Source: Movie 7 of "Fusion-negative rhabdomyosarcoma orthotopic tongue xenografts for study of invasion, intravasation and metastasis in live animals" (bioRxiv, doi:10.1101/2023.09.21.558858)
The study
The authors inject cells of human PAX3/7 fusion-negative rhabdomyosarcoma lines, a childhood soft-tissue cancer, into the tongues of immunodeficient (athymic nude) mice, and follow the grafts by bioluminescence imaging, histology, RNA sequencing and non-invasive two-photon microscopy in the live, anaesthetised animal.

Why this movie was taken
It is part of the description of how single tumour cells behave inside living tissue. The cells are RD cells stably expressing EGFP in the cytosol (green); no other structure is labelled in this movie, so the surrounding tissue is dark. The tongue is gently pulled out and steadied on a heated stage. Single panel, a maximum-intensity projection of an image stack (2 µm steps). The printed clock (h:min:s) runs from 0 to about 10 min 33 s. Scale bar 20 µm. The text places this kind of imaging within the first 10 days after injection; the exact day of this movie is not stated.

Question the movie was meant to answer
What do the outlines and surfaces of the tumour cells do over about ten minutes in the tongue?

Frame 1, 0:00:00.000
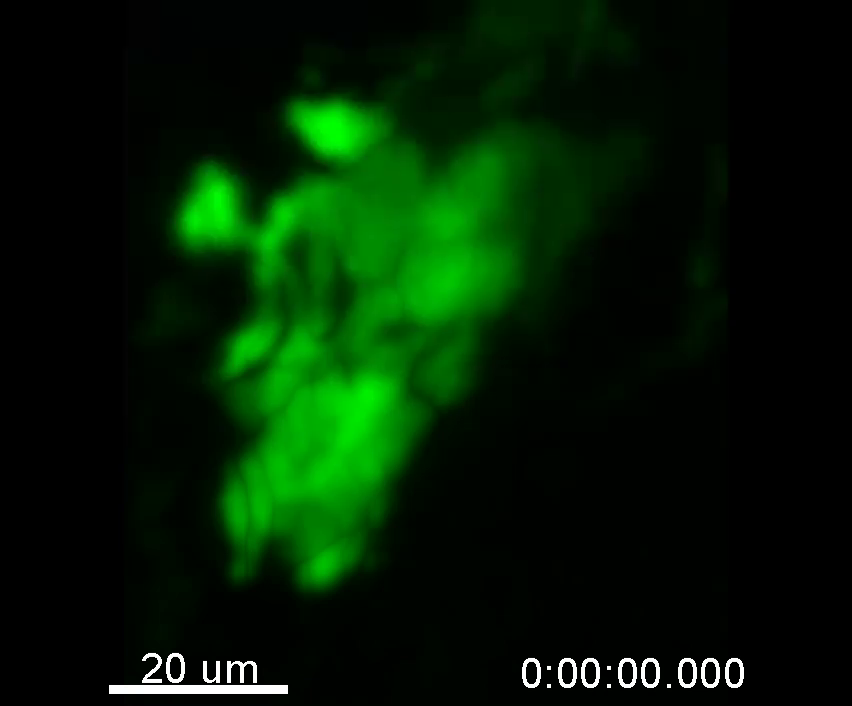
These are RD cells, human fusion-negative rhabdomyosarcoma cells that resemble muscle precursors stalled before full differentiation, growing as a graft in the living mouse tongue. EGFP fills their cytosol, so it reports cell shape and overlap but not actin, membrane or adhesions. The host muscle fibres, matrix, vessels and stromal cells are present but unlabelled. In other tumour cells, cortical actomyosin tension, actin-driven protrusion and adhesion to matrix and neighbours set the outline. In blebbing cells, a bleb typically inflates in 10–30 s and retracts over the next 1–2 min (PMC4632591), while crawling a cell length usually takes much longer. Ten minutes should therefore test surface activity more than migration.

At the start, the tumour cells form a tight, irregular group about 50–60 µm long. Thin dark seams separate closely apposed profiles, including slender ones lying side by side at one end, which suggests that cells or their extensions are moulded against each other. Wider dark gaps probably hold matrix or host cells. Two compact, bright bodies under 12 µm across sit at the margin; one is set off from the slender cells by a gap of 2–3 µm with a dimmer bridge across it. They could be small rounded cells, thick protrusions or fragments. Brightness differs between cells, through expression, thickness or depth, and the projection merges overlapping cells, so I can't count them. One frame cannot yet show which edges are active.

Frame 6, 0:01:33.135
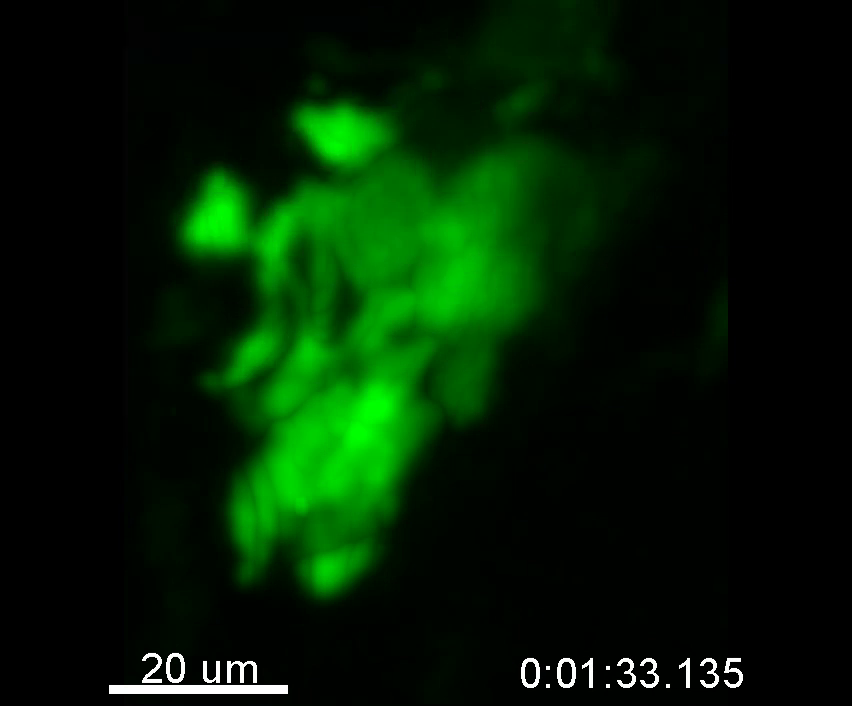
The tumour cells hold their neighbours and overall arrangement over these 93 seconds, and most of the change looks passive. Nearly the whole graft moves the same way, by about 1 µm at the two compact bodies and roughly 2 µm along the opposite flank. Cells crawling independently would not keep such order, so the host tissue is probably carrying and slightly straining them, through breathing, pulse or muscle relaxation. Several seams also sharpen, including one setting off the bright cell end at the tip of the group, which fits a small change in depth as well as real reshaping.

One slender cell at the margin is the best candidate for active change: its faint pointed end now reaches about 2 µm farther into the dark tissue, against the general shift. Actin-driven extension could do this, but the tip may simply have come into the imaged depth. The two compact bodies persist as angular shapes, with no clear bleb, which argues against their being short-lived blebs.

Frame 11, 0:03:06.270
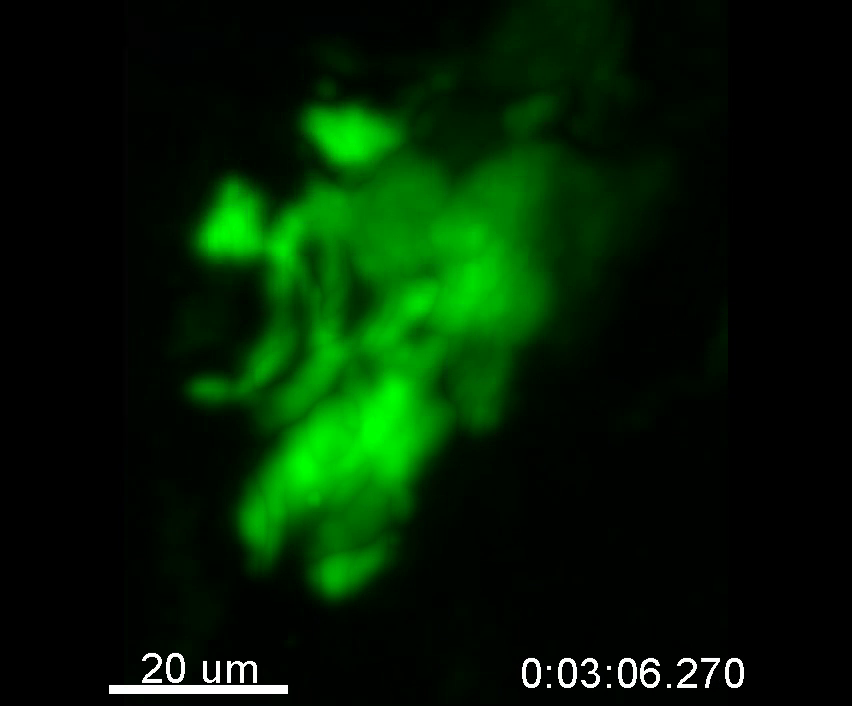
The slender cell at the margin is now clearly pushing a protrusion into the unlabelled tissue, which strengthens the earlier tentative reading. Its tip advances about 2 µm while most of the graft shifts 1–2 µm the other way, a relative gain of 3–4 µm in 93 seconds. The faint point has become a brighter club about 5 µm long on a narrow neck, while the cell portion behind it dims and thins. That probably means cytosol is flowing outward. A change of depth alone would not easily explain the elongation.

Actomyosin pressure could be inflating a bleb-like end, or actin polymerisation could be pushing a pseudopod through a tight gap in the matrix; cytosolic EGFP cannot tell these apart. The cell's body has not followed, so this is protrusion, not yet migration.

The other cells mostly keep their places. The paired slender profiles at the far end blur together, probably through a change in depth or overlap rather than fusion.

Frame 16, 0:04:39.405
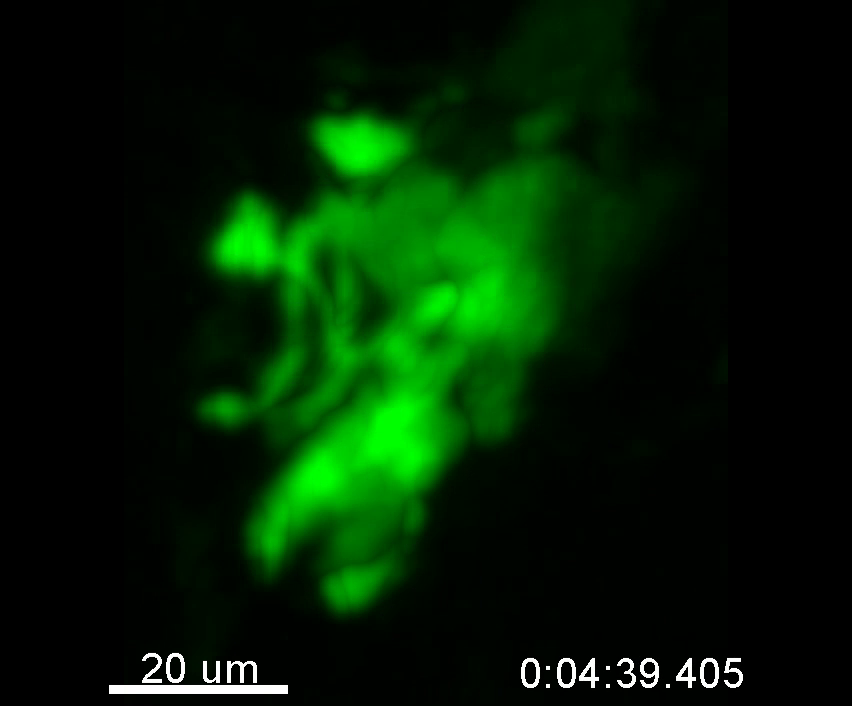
The slender marginal cell slows the advance of its protrusion and fills it out. The club widens by roughly 0.7 µm into a bulb and lengthens by about 1 µm, to nearly 6 µm, while the neck stays thin and dim. Most of the graft shifts 1.5–2.5 µm in one direction and the bulb travels with it, so its tip gains only about 1–1.5 µm on the neighbouring cells, much of it sideways. The EGFP signal beyond the neck rises by about half and the cell portion behind it dims further, so cytosol has probably kept entering through the neck, although a depth change could add to this. A rounded end favours pressure-driven, bleb-like swelling somewhat, but an actin-rich pseudopod blocked by matrix could look similar. The cell body still has not followed.

Inside the group, one elongated profile now ends in a brighter, compact oval, set off from its neighbour by a seam. Local contraction could gather cytosol there, but seams elsewhere sharpen or fade too, so changing depth may explain much of this. The two compact bodies stay angular and mostly ride with the tissue. The one near the slender cells now lies closer to them, its gap narrowing and brightening.

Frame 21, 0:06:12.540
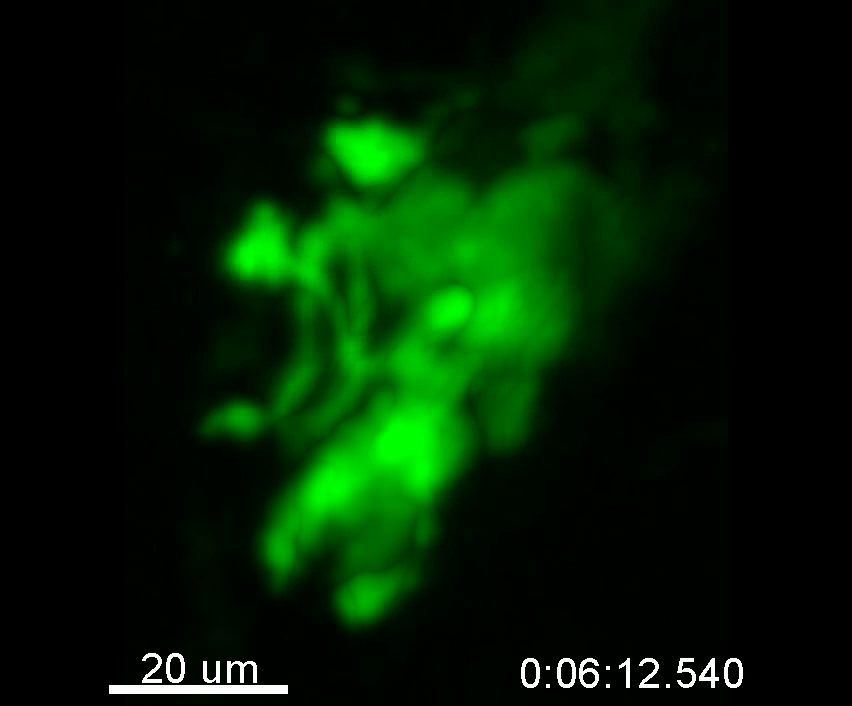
The slender marginal cell extends again from the end of its bulb, which now tapers to a faint, narrow point. Most of the graft shifts together by about 2 µm and carries the bulb and neck with it. The tip also moves about 2 µm, but in a direction of its own, so it gains roughly 1.5 µm on its neighbours; the club lengthens from about 6 to 7.5 µm. The blunt end seen before has been replaced by a point emerging from one side of the bulb, so this is a new growth direction rather than an end held in place by matrix while the tissue moves away. The neck stays thin, and the cell body still has not followed. A pointed tip weakens the earlier lean toward a bleb. Actin-driven extension, or cytosol squeezed into a narrow gap in the matrix, now fits better.

Inside the group, the compact oval persists, becoming brighter, wider and rounder, about 5 by 4 µm. That strengthens the case for local rounding or swelling of a cell end, perhaps driven by cortical contraction, but a depth change could still contribute. The other cells mostly ride along, keeping their contacts.

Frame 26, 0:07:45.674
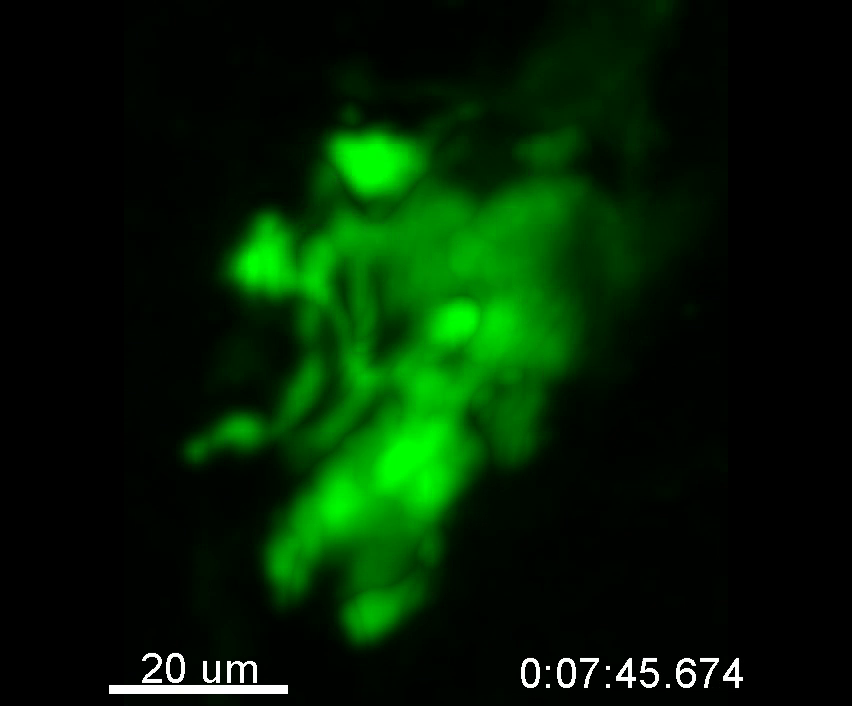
The slender marginal cell is extending its protrusion again, and a small second swelling, about 2–3 µm across, now lies beyond the bulb across a short constriction. The tip gains roughly 2.5–3 µm on its neighbours, lengthening the part beyond the neck from about 7.5 to 10 µm. It advances outward while the graft shifts 1.5–2 µm in another direction, so passive carriage by the tissue cannot account for it.

The narrow point has filled with cytosol and bent away from the bulb's axis, and the total EGFP signal beyond the neck has risen by about a quarter. Probably the cell is probing a gap in the unlabelled tissue, with actin pushing the tip forward or actomyosin pressure forcing cytosol through a constriction; a small bleb at the tip also fits. Its body still has not followed.

The compact oval rides with its neighbours and grows only slightly wider, so its rounding continues slowly. The paired slender profiles at the far end, which had blurred together, show as two again; that favours changing overlap or depth over fusion. A dim profile beside the upper compact body is also clearer, another sign that the imaged depth is shifting. No cells clearly rearrange.

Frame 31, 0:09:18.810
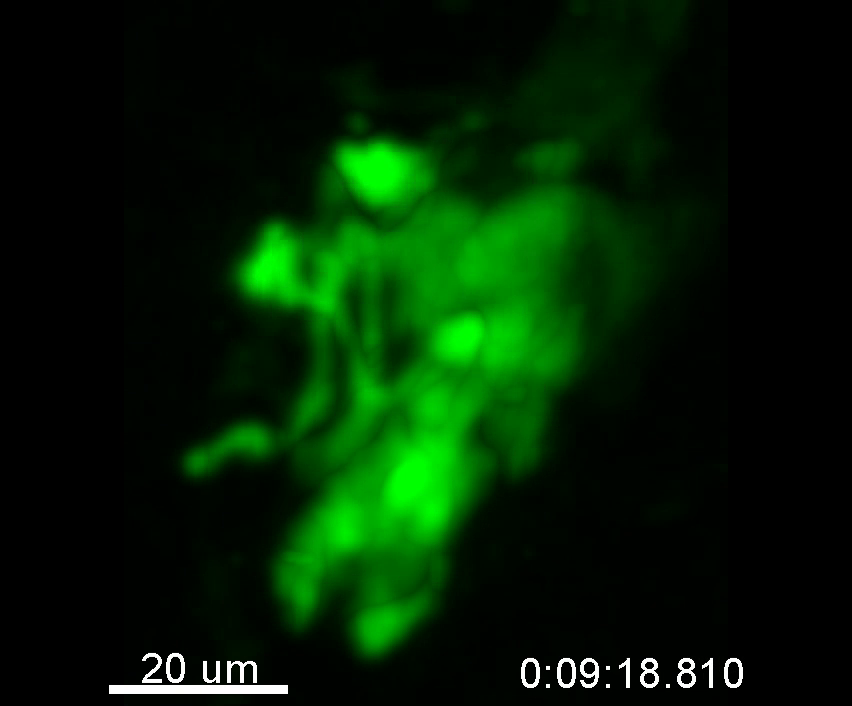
The slender marginal cell keeps its protrusion out and evens it into a curved finger, with only a slow advance. The constriction beyond the bulb fills and thickens while the bulb becomes longer and less round, so cytosol is probably spreading from the bulb towards the tip. The tip gains only about 1 µm on its neighbours, less than in the previous interval, and the part beyond the neck is now roughly 11 µm long. Its persistence over several minutes and its pointed, then bent, growth argue against a simple short-lived bleb. An actin-supported pseudopod fits better, though pressure-driven flow may help fill it. The neck remains thin and has dimmed, and the cell body has not followed.

The compact body nearest the slender cells again shows a dark gap of about 2 µm beside its neighbour, bridged along one edge. A similar bridged gap was there at the start and had narrowed by the middle minutes, so the two surfaces have drawn together and are now parting. Contact may be loosening, but a depth change could also close and reopen the gap. The graft otherwise shifts 1–2.5 µm together, with the oval slightly rounder and no cells exchanging places.

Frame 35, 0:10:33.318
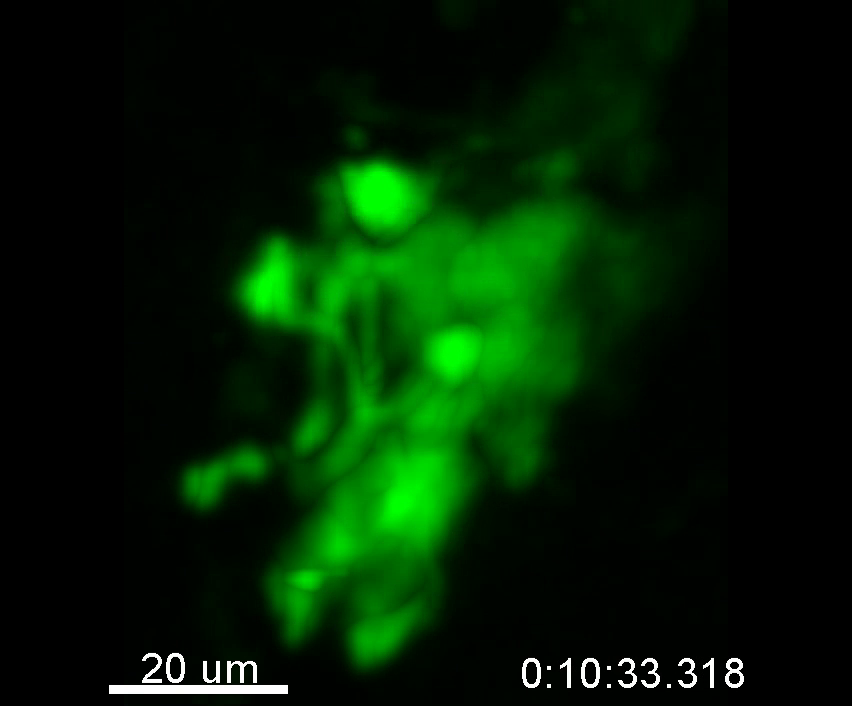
The slender marginal cell switches from lengthening its protrusion to swelling its end. Over these 75 seconds the narrow tip becomes a broad, slightly lobed head about 5 by 4 µm, while the older bulb behind it shrinks, so cytosol has probably moved outward. Most of the graft shifts 1.5–2.5 µm, and the head expands about 2 µm beyond that, mainly sideways. Swelling within about a minute revives a bleb-like, pressure-driven contribution, perhaps on an actin-supported stalk, though a pseudopod spreading past a tight gap would look similar.

The neck has almost faded, and the cell end behind it is brighter and blunter, yet a faint bead of EGFP still lies in the gap. The neck may be thinning or pinching, but a thread too thin or out of depth could still connect them. No body has crawled outward.

The oval and the upper compact body look rounder, perhaps through cortical contraction or a depth change. The other compact body parts a little further from its neighbour: the gap widens to about 2.5 µm and the bridge dims, so contact may still be loosening. A bright, sharp-edged profile about 4 by 2 µm now crosses the slender profiles at the far end; its flat edge could come from motion during the scan, so I do not read it as a new protrusion. Over ten minutes, this graft reshapes its edges locally without rearranging its cells.

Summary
RD rhabdomyosarcoma cells in this tongue graft stay packed against their neighbours while a few local surfaces reshape. EGFP reports where cytosol is; actin, myosin, adhesions and host tissue are unseen. Over 10 min 33 s the host tissue carries the whole group about 9–11 µm, probably through muscle relaxation or slow drift, so active change must be judged against neighbouring cells. One slender marginal cell stands out. It extends a club on a thin neck by 3:06, fills it into a bulb by 4:39, sends a point out from it at 6:12, adds a second swelling at 7:45, evens into a finger at 9:18 and swells at its end by 10:33. Its tip gains roughly 10–11 µm on its neighbours, and the EGFP signal beyond the neck about triples between 3:06 and 10:33, while its body does not follow. Inside the group, an elongated profile gathers into a bright oval from 3:06 and keeps growing rounder to the end. Probably actin extension and actomyosin pressure both contribute, but this label cannot separate them.

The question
Partly answered. Most tumour cells keep their outlines and contacts over ten minutes, while at least one marginal cell repeatedly extends and reshapes a protrusion. The frames at 0:00, 3:06, 6:12, 7:45 and 10:33 show this most clearly: faint point, club, pointed bulb, double swelling, then broad lobed head. The oval (3:06 onward) and the rounder upper compact body (10:33) show slower rounding, less securely because depth changes as the tissue moves. The other compact body closes on its slender neighbour by the middle minutes and parts from it again by 9:18–10:33. No cell crawls away or exchanges places. The clock ticks every 18.6 s, but the picture changes only about every 93 s (75 s for the last step), so rapid blebs could come and go unseen. Cytosolic EGFP hides fine membrane ruffles, and the projection merges overlapping surfaces.

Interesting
1. The protrusion keeps filling while it changes between widening, lengthening and swelling at its end (3:06–10:33). The cell may combine actin-driven extension with pressure-driven filling, or squeeze through matrix gaps. The reshaping is fairly certain; the mechanism is not. Image LifeAct and a membrane marker every few seconds, with collagen second-harmonic signal, and inhibit Arp2/3 or ROCK.

2. The neck nearly vanishes as cytosol collects beyond it (10:33). The cell could be shedding a large fragment, which might also explain the compact marginal bodies. Low confidence: a faint bead still lies in the gap, and in another movie of this study (Movie 6) an RD cell beside a vessel shows a bead about 15 µm ahead of it along a faint strand that is only intermittently visible. Follow it longer with a membrane label, add a nuclear marker, and bleach one side to test whether cytosol still exchanges.

3. The oval and the upper compact body become rounder without being displaced from their neighbours. This could mean cortical contraction, early mitotic rounding or cell stress; low to moderate confidence. Measure volume in the original stacks, and add histone and caspase reporters.

